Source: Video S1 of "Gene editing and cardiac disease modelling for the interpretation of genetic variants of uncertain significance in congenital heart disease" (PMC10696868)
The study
The authors use CRISPR homology directed repair to put a patient's GATA4 variant (p.Arg283Cys) into human induced pluripotent stem cells (KOLF2-C1 line), differentiate edited and matched unedited clones into cardiomyocytes with a commercial kit, and compare the two at the cellular, transcriptomic and functional levels.

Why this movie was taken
It is the wild-type control (GATA4_WT, no variant), a representative video of the differentiated culture; a companion video shows the heterozygous variant cells. It is a single panel of live cells by plain light microscopy, with no fluorescent marker, so the colours report no label. The culture fills the whole field. The day of filming is not stated for the video; beating was scored at about day 20 of differentiation. 87 frames; the frame interval and playback speed are not stated and no clock is printed. Scale bar 100 µm.

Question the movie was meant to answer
Do the differentiated wild-type cells move or contract, and if so, over how much of the field and with what pattern?

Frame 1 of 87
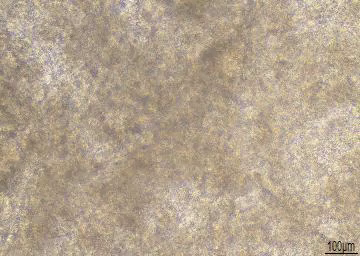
The wild-type iPSC-derived cells have grown into a confluent sheet that fills a field about a millimetre across, with no bare substrate. Denser and more translucent areas grade into each other, which suggests uneven thickness, probably from cells piling up in places; without a label, only light absorption and scattering make this contrast. The compressed image hides individual cell borders and sarcomeres, so cardiomyocytes cannot be told apart here from the non-myocytes that such differentiations usually also contain.

In iPSC-cardiomyocytes generally, spontaneous depolarisation opens L-type calcium channels, and the entering calcium, amplified by release from the sarcoplasmic reticulum, binds troponin and lets myosin pull on actin. SERCA and the sodium-calcium exchanger then clear the calcium and the cells relax. Gap junctions pass the depolarisation on, so a well-coupled sheet shortens almost together, while poorly coupled islands beat separately. GATA4 helps switch on the genes for this machinery, which is why the unedited cells are the reference for p.Arg283Cys.

The movie asks whether this sheet contracts, how widely and how synchronously. One still cannot say whether the cells are resting or mid-beat; the test is whether tissue texture shifts and returns repeatedly, and whether distant regions do so together.

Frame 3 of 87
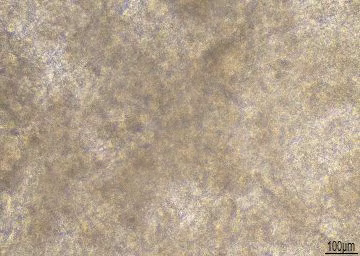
The sheet is moving actively, probably in a contraction: over two frames tissue on one flank shifts roughly 7 µm toward the middle of the culture and about as far toward the upper edge, nearly all of it in the second step. Tissue in the middle and near the lower edge follows by about half as much, while the opposite flank hardly moves. This unequal displacement argues against stage drift, which would carry everything equally.

If this is a beat, actively shortening cardiomyocytes are probably pulling on neighbours through adherens junctions and desmosomes. Displacement therefore does not identify the cells generating force, since passive non-myocytes would be dragged along. No return is visible yet, and the movie opened with no resting position to compare, so neither the phase of the beat nor a rhythm is established. The weak movement on the opposite flank could mean stiffer attachment, different timing or few myocytes.

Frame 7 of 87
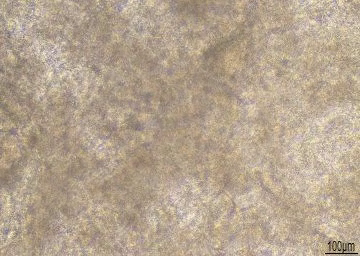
The sheet finishes shortening and begins to relax. Tissue on the flank that had moved inward creeps about 2 µm further in until frame 5, then turns and moves back outward by roughly 4 to 5 µm by frame 7. The middle keeps moving inward a frame longer, by about 3 µm, before it too turns, and the opposite flank also gives way slightly between frames 5 and 7. This reversal strengthens the earlier reading of a beat over one-way drift, although a single excursion does not establish a rhythm.

The later turn in the middle would fit tissue that is still being drawn along while the flank starts to yield. Probably cross-bridges are releasing as SERCA and the sodium-calcium exchanger lower calcium, and stretched neighbours and matrix recoil; neither calcium nor force is measured.

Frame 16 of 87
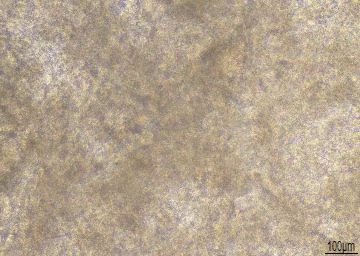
The sheet relaxes fully, rests, and then starts a second contraction. All regions recoil together by about frame 9, and from frame 10 to 15 the tissue is virtually motionless across the field, which fits a diastolic interval with calcium low and cross-bridges mostly detached. In iPSC-cardiomyocytes generally, pacemaker current through HCN channels and spontaneous calcium release from the sarcoplasmic reticulum then bring the membrane slowly back to threshold; neither is visible here.

At frame 16 nearly the whole sheet jerks toward the lower edge within one frame: by roughly 13 µm on the active flank, 12 µm in the middle and 6 µm on the opposite flank. The tissue near the lower edge, below the middle, moves only about half as far as the middle, so the sheet shortens along this axis by about 1%. A stage jolt would carry every region equally; this gradient points to cells that fire almost together, with the opposite flank either contracting weakly or being dragged. The first visible direction of pull differs from the inward movement seen in the first beat, so force may develop in stages.

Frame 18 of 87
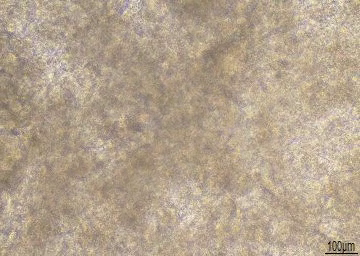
The sheet is in its second contraction, and the pull changes direction. Between frames 16 and 18 tissue on the active flank gives back about 7 µm of its shift toward the lower edge while moving roughly 8 µm toward the middle of the culture. The middle does the same with about half the amplitude, and the opposite flank stays displaced by about 6 µm, neither pulling further nor returning.

A two-stage pull, first along the sheet toward the lower edge and then inward, would arise if cells near or beyond that edge build force first and those within or beside the flank build force slightly later, or if oblique fibres redistribute load as they shorten. The same inward and upward turn occurred over frames 1 to 3, so the first beat probably had this structure too. Displacement cannot show which cells fired first: in other hiPSC-cardiomyocyte sheets the order of mechanical contraction does not necessarily follow the order of electrical excitation (PMC7511828).

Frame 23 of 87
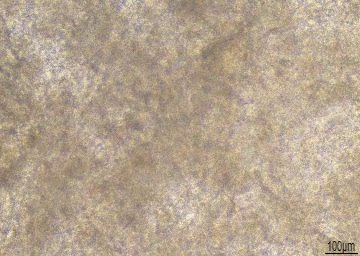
The sheet holds its second contraction and then relaxes. Tissue on the active flank creeps about 2 µm further inward to frame 20, hardly yields to frame 21, and then moves back outward by roughly 7 µm to frame 23, close to its resting place. The middle and the opposite flank return at the same time, each by about 5 µm, so relaxation involves the whole visible sheet, with the largest travel on one side.

Two pulls, each reversed to the same position, make beating much more convincing than drift. Calcium is probably being cleared and cross-bridges detaching, while stretched neighbours and matrix pull the tissue back. The near-simultaneous return suggests that the regions are tightly joined, electrically through gap junctions, mechanically through their adhesions, or both; a movie of movement alone cannot separate the two.

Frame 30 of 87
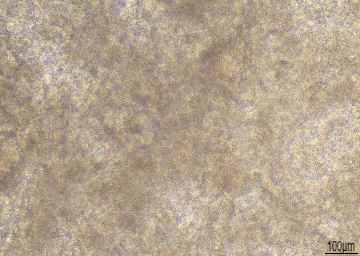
The sheet finishes relaxing, rests, and starts a third contraction. All regions are back in place by about frame 25 and stay nearly motionless through frame 29. This second pause, like the first, fits diastole, with low calcium and few attached cross-bridges as the membrane probably drifts back toward threshold.

At frame 30 almost the whole sheet again jerks toward the lower edge within one frame, by roughly 12 µm on the active flank, 11 µm in the middle and 5 µm on the opposite flank. The direction and regional pattern closely match frame 16, exactly 14 frames earlier. A repeat this precise suggests that the same cells are triggered again, probably by one pacemaker group, although two intervals are needed to judge regularity.

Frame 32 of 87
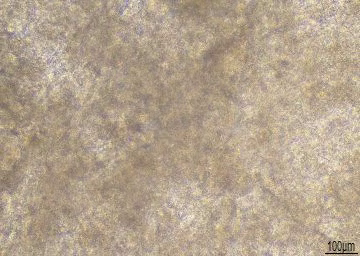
The sheet is in its third contraction and the pull again turns from the lower edge toward the middle of the culture. Between frames 30 and 32 tissue on the active flank moves roughly 8 µm inward and gives back about 5 µm of its earlier shift, the larger part in the second step. The middle follows with about half the inward travel, and the opposite flank remains displaced by about 6 µm rather than returning to rest.

The same sequence followed the frame 16 onset, so each activation seems to recruit force in the same order. A fixed order would be expected if activation spreads along the same path from one group of spontaneously depolarising cardiomyocytes, or if the tissue's fixed fibre directions and anchorage steer each contraction alike. The opposite flank is clearly moved by the beat, but steady displacement with little local shortening could be passive drag as well as weak contraction.

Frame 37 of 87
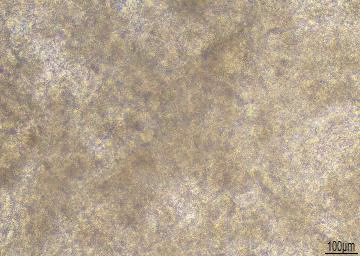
The sheet holds its third contraction briefly and then relaxes. Tissue on the active flank creeps inward by another 1 to 2 µm to frame 34, stays there to frame 35, then moves back outward by roughly 6 µm by frame 37. The middle returns by about 5 µm and the opposite flank by about 4 µm over the same frames. The second beat also turned slowly before a quick recoil, at nearly the same point in its cycle, so relaxation as well as onset now appears to repeat.

The hold probably means that calcium is still high enough to keep cross-bridges cycling; as SERCA and the sodium-calcium exchanger lower it, force falls and stretched neighbours and matrix pull the tissue back. A similar time course from beat to beat suggests that the same cells are activated and cleared of calcium in much the same way, though only movement is measured here.

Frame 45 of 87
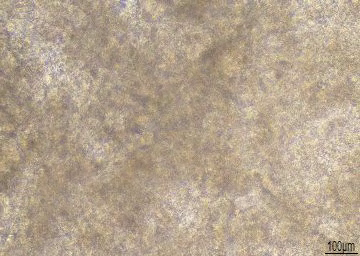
The sheet finishes its third relaxation, rests, and starts a fourth beat. All regions settle by about frame 39 and stay in place to frame 43, another diastolic interval with calcium probably low and most cross-bridges detached while pacemaker cells drift back toward threshold.

At frame 44 the movement toward the lower edge is caught partway, at roughly 6 µm on the active flank and 3 µm on the opposite flank. By frame 45 it reaches about 13 µm on the active flank, 12 µm in the middle and 6 µm on the opposite flank. The partial step still involves all regions at once, so the beat starts across the field within less than a frame. The onset falls 14 frames after the one at frame 30 and has the same direction and gradient as the two before it. Two equal intervals support regular firing, although the frame interval is unknown and no rate can be given.

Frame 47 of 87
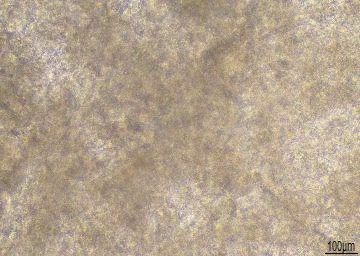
The sheet is in its fourth contraction: between frames 45 and 47 tissue on the active flank moves roughly 7 µm inward while giving back about 7 µm of its shift toward the lower edge. The middle moves inward by about half as much, and the opposite flank stays displaced by about 6 µm.

Tissue at the outer edge has moved further inward than tissue near the middle, so the few hundred micrometres between them shorten by about 1%. Such slight shortening is expected where contracting cardiomyocytes work against matrix, attachment and passive neighbours, and it suggests that at least some of the force is generated within this strip. The opposite flank shows much less shortening, so whether its cells contract or are carried along is still open.

The sequence, first a pull toward the lower edge and then an inward turn, has now followed three successive onsets. Its repetition fits a stable pacemaker group recruiting the same cells in the same order, though neither voltage nor calcium is measured.

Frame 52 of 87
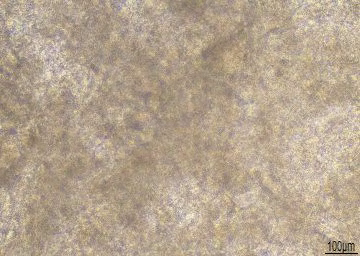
The sheet holds its fourth contraction and then relaxes. Tissue on the active flank creeps inward by about 2 µm to frame 49, then moves outward by roughly 7 µm by frame 52. The middle returns by about 5 µm and the opposite flank by about 4 to 5 µm over the same three frames, so the strip that had shortened lengthens again while the whole sheet recoils.

A hold followed by recoil at about the same point in the cycle as in beats two and three supports a repeatable contraction. Calcium probably stays high enough during the hold to sustain cross-bridges, then falls as it is cleared, letting stretched neighbours and matrix restore length. The opposite flank recoils with the rest, which shows mechanical coupling across the field but does not show that its own cells fired.

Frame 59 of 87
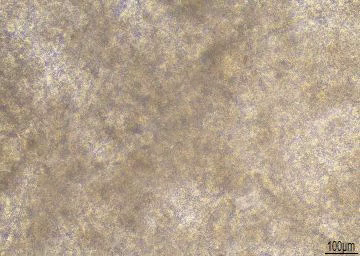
The sheet finishes relaxing from its fourth contraction, rests, and starts a fifth. All regions are back in place by about frame 53 or 54 and stay still to frame 57, a fourth pause that again fits diastole.

At frame 58 the tissue has begun to move toward the lower edge, by roughly 3 µm on the active flank and in the middle and 2 µm on the opposite flank. By frame 59 the shift reaches about 13, 12 and 6 µm in these regions. Force therefore first develops along the same line as in the earlier onsets, and the opposite flank joins within the same frame. This is again 14 frames after the previous onset, so the spacing is now supported by several equal intervals. Because the opposite flank moves only half as far, it may contain fewer myocytes, be more firmly anchored or simply be towed.

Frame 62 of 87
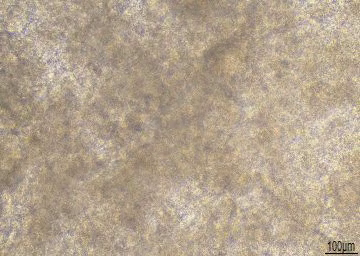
The sheet is in its fifth contraction. Between frames 59 and 62 tissue on the active flank moves roughly 7 µm inward while giving back about 8 µm of its shift toward the lower edge, starting in the first step. The middle moves inward by about 4 µm, and the opposite flank stays displaced by about 5 to 6 µm.

The turn from a lower-edge pull to an inward pull repeats the pattern of the earlier beats, which fits repeated action potentials that release calcium and recruit much the same cardiomyocytes in the same order. The largest displacement shows no decline from beat to beat, so calcium release and cross-bridge force are probably restored between beats, although neither is measured. The opposite flank shortens by only about half a percent along the inward direction, which could be weak contraction or compression by its neighbours.

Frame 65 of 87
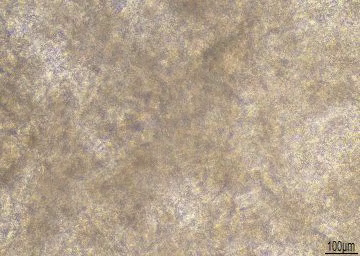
The sheet holds its fifth contraction briefly and then relaxes. Tissue on the active flank is innermost at frame 63, yields about 1 µm by frame 64, and moves outward by another 4 to 5 µm at frame 65. The middle and the opposite flank turn at almost the same time and return by about 3 to 4 µm and 2 to 3 µm. Calcium has probably fallen enough for cross-bridges to detach faster than they form, letting stretched neighbours and matrix pull the sheet back toward its resting length.

The fast part of the recoil has now come at about frames 7, 22, 36 to 37, 51 and 65, again 14 to 15 frames apart. Onsets and relaxations therefore keep the same rhythm, as expected of a steadily firing pacemaker group with a stable contraction time, although the rate remains unknown. The recoil is not yet complete.

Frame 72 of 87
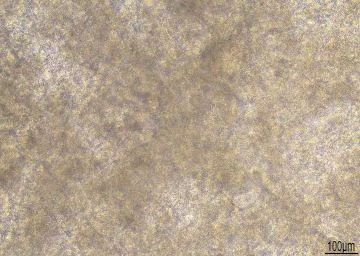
The sheet completes its fifth relaxation, rests, and begins a sixth activation. Tissue on the active flank and in the middle moves outward by its last 4 µm or so by frame 67, the opposite flank by about 2 µm, and then all regions keep their positions through frame 71. The return fits falling calcium, with the last cross-bridges detaching while stretched matrix and neighbours restore length. Each pause so far has followed nearly full recovery, so the sheet has time to relax before its next activation, as expected if calcium clearance keeps pace with the beat.

At frame 72 the whole sheet has started to shift toward the lower edge, by roughly 3 µm on the active flank and in the middle and about 2 µm on the opposite flank. The movement is small, but its direction and spread match the start of the fifth beat at frame 58, exactly 14 frames earlier, so a new contraction is probably under way.

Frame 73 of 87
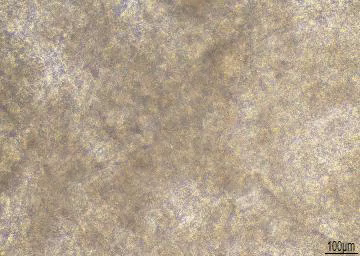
The sheet contracts a sixth time. In this single step tissue on the active flank moves a further 10 µm toward the lower edge and about 3 µm inward, the middle moves about 9 µm and the opposite flank about 5 µm. The total shift from rest, roughly 13, 12 and 6 µm, equals that of the earlier onsets. The cells have fired on schedule, with entering calcium probably starting cross-bridge cycling.

The whole field moves within one frame, so activation either crosses it faster than the frame interval or is local and tows the remainder at once. The movement toward the lower edge has opened each beat whose onset was seen, which makes a real mechanical sequence, such as oblique fibres or uneven recruitment, much likelier than an imaging effect. Image texture is refreshed in this frame, but the shift agrees with onsets that had no such refresh.

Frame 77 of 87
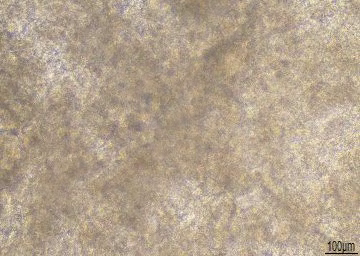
The sheet turns its sixth pull inward and holds it. Tissue on the active flank moves roughly 6 µm toward the middle and gives back about 7 µm of its shift toward the lower edge. Most of this occurs by frame 75, and the tissue then creeps to its innermost position by frame 77. The middle moves inward by about 5 µm, and the opposite flank remains displaced by about 6 µm. The inward displacement from rest, about 9 µm, matches the earlier beats.

Calcium is probably still high enough to keep cross-bridges cycling against stretched neighbours and matrix. Recoil of the flank is not yet visible; earlier turning points place it just after this frame. The partial return toward the upper edge again accompanies the inward pull, so it is part of the contraction sequence, perhaps later-recruited cells pulling across the first direction of force, rather than relaxation.

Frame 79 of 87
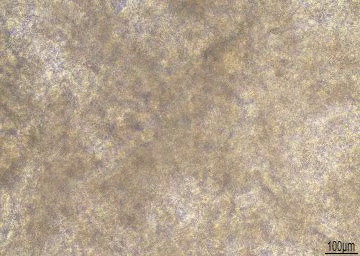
The sheet is relaxing from its sixth contraction. Tissue on the active flank moves outward by roughly 6 µm, slightly to frame 78 and mostly in the next step. The middle returns by about 5 µm and the opposite flank by about 4 µm in the same two frames, so the whole sheet recoils together and the shortened strip lengthens again.

The fast recoil comes about 14 frames after that of the fifth beat, as the earlier turning points predicted. This supports a regularly firing pacemaker group and a repeatable contraction, although the rate remains unknown. Calcium has probably fallen far enough for cross-bridges to detach faster than they form, while stretched neighbours and matrix supply the return. The opposite flank moves in time with every beat, but contraction of its own cells remains unproven.

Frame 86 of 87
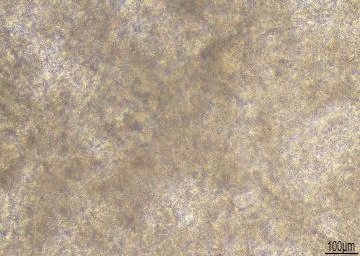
The sheet finishes relaxing from its sixth contraction, rests, and begins another activation. Tissue on the active flank returns by a last 3 to 4 µm, with the middle and opposite flank finishing at the same time, and all regions are still from about frame 81 to 85. This fits another diastole: calcium has probably returned to a low level, few cross-bridges remain attached, and stretched neighbours and matrix have restored the sheet's length.

At frame 86 the whole sheet shifts slightly toward the lower edge, by roughly 2 µm on the active flank and in the middle and about 1 µm on the opposite flank. The direction, spread and timing, 14 frames after frame 72, match the start of the sixth beat, so a seventh contraction is probably beginning.

Six contractions, each followed by recoil to the same position, show that these wild-type cells beat regularly, with movement across the whole field and about twice as much on one flank as on the other. Whether the less mobile flank also generates force remains unknown.

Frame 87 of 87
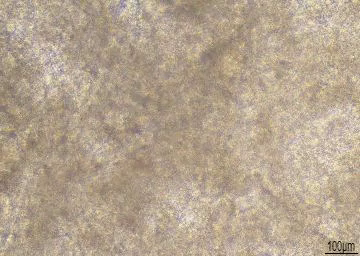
The sheet begins a seventh contraction as the movie ends. In this one step tissue on the active flank moves a further 12 µm toward the lower edge, the middle about 10 µm and the opposite flank about 5 µm, with little inward movement as yet. The total shift, size and regional gradient match the earlier onsets, and the step comes 14 frames after the similar one at frame 73. A new action potential has probably released calcium and started cross-bridge cycling on schedule; the inward turn and recoil lie beyond the last frame.

The movie therefore answers its question for movement: the wild-type sheet beats regularly, about every 14 frames, and almost the entire field moves within the same frame. Each pull runs first toward the lower edge and then toward the middle, with the largest travel on one flank. Whether the opposite flank contracts actively or is towed, and the rate in seconds, remain unshown.

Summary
The wild-type iPSC-derived cells form a confluent sheet that contracts and relaxes repeatedly. The movie opens during a contraction, which recoils by about frame 9. Further beats start at frames 16, 30, 44, 58, 72 and 86, and the tissue is nearly motionless between them. Each seen onset carries almost the whole field toward the lower edge within one or two frames, by roughly 13 µm on one flank, 12 µm in the middle and 6 µm on the opposite flank. In the six beats that run on, the pull then turns: the active flank moves about 8 to 9 µm toward the middle and gives back part of its first shift. After a short hold all regions recoil together, fastest near frames 7, 22, 36–37, 51, 65 and 79. The seventh beat is cut off after its onset.

In cardiomyocytes generally, spontaneous depolarisation lets calcium in and triggers more release from the sarcoplasmic reticulum. Calcium binding to troponin allows myosin to pull on actin, and its removal lets stretched tissue recoil. That sequence probably drives these beats, with junctions dragging passive neighbours, but the movie measures only movement, not voltage, calcium or cell identity.

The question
The wild-type culture does contract: six pulls each reverse to the same resting position, and a seventh begins. Nearly all of the field moves, and different regions start within the same frame, so the motion is field-wide and synchronous at this time resolution. It is uneven, being about twice as large on one flank as on the other. The displacement varies smoothly across the sheet and changes direction during each beat, which a stage jolt would not produce. The beat is regular, about 14 frames from onset to onset, with no decline in size. Rate in seconds cannot be judged because the frame interval is unknown, and synchronous movement does not prove that every region fires. No comparison with the variant cells is made here.

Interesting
First, the opposite flank moves with every beat but only half as far, and shortens by only about half a percent. I am confident of the movement but not of its cause: its cells may contract weakly, be firmly anchored or be towed. Calcium imaging followed by troponin T and connexin 43 staining of the same field would separate these.

Second, every pull whose onset is seen and that runs on has two stages, first toward the lower edge and then inward. I am confident of the sequence. It could reflect staggered recruitment, oblique fibres or cells contracting outside the field. In other hiPSC-cardiomyocyte sheets, excitation spread in one direction from a certain region but the order of contraction did not necessarily follow it (PMC7511828), so displacement alone cannot locate the pacemaker. Faster voltage and motion mapping over a wider field, then α-actinin staining for sarcomere orientation, would test this.

Third, the active flank creeps further inward for a few frames after the fast pull, and then most of its recoil takes about three frames. I am fairly sure of this time course. Slow calcium clearance could set the hold, as could viscoelastic neighbours. Simultaneous calcium and motion recording at a known frame rate, with and without SERCA inhibition, would help decide.

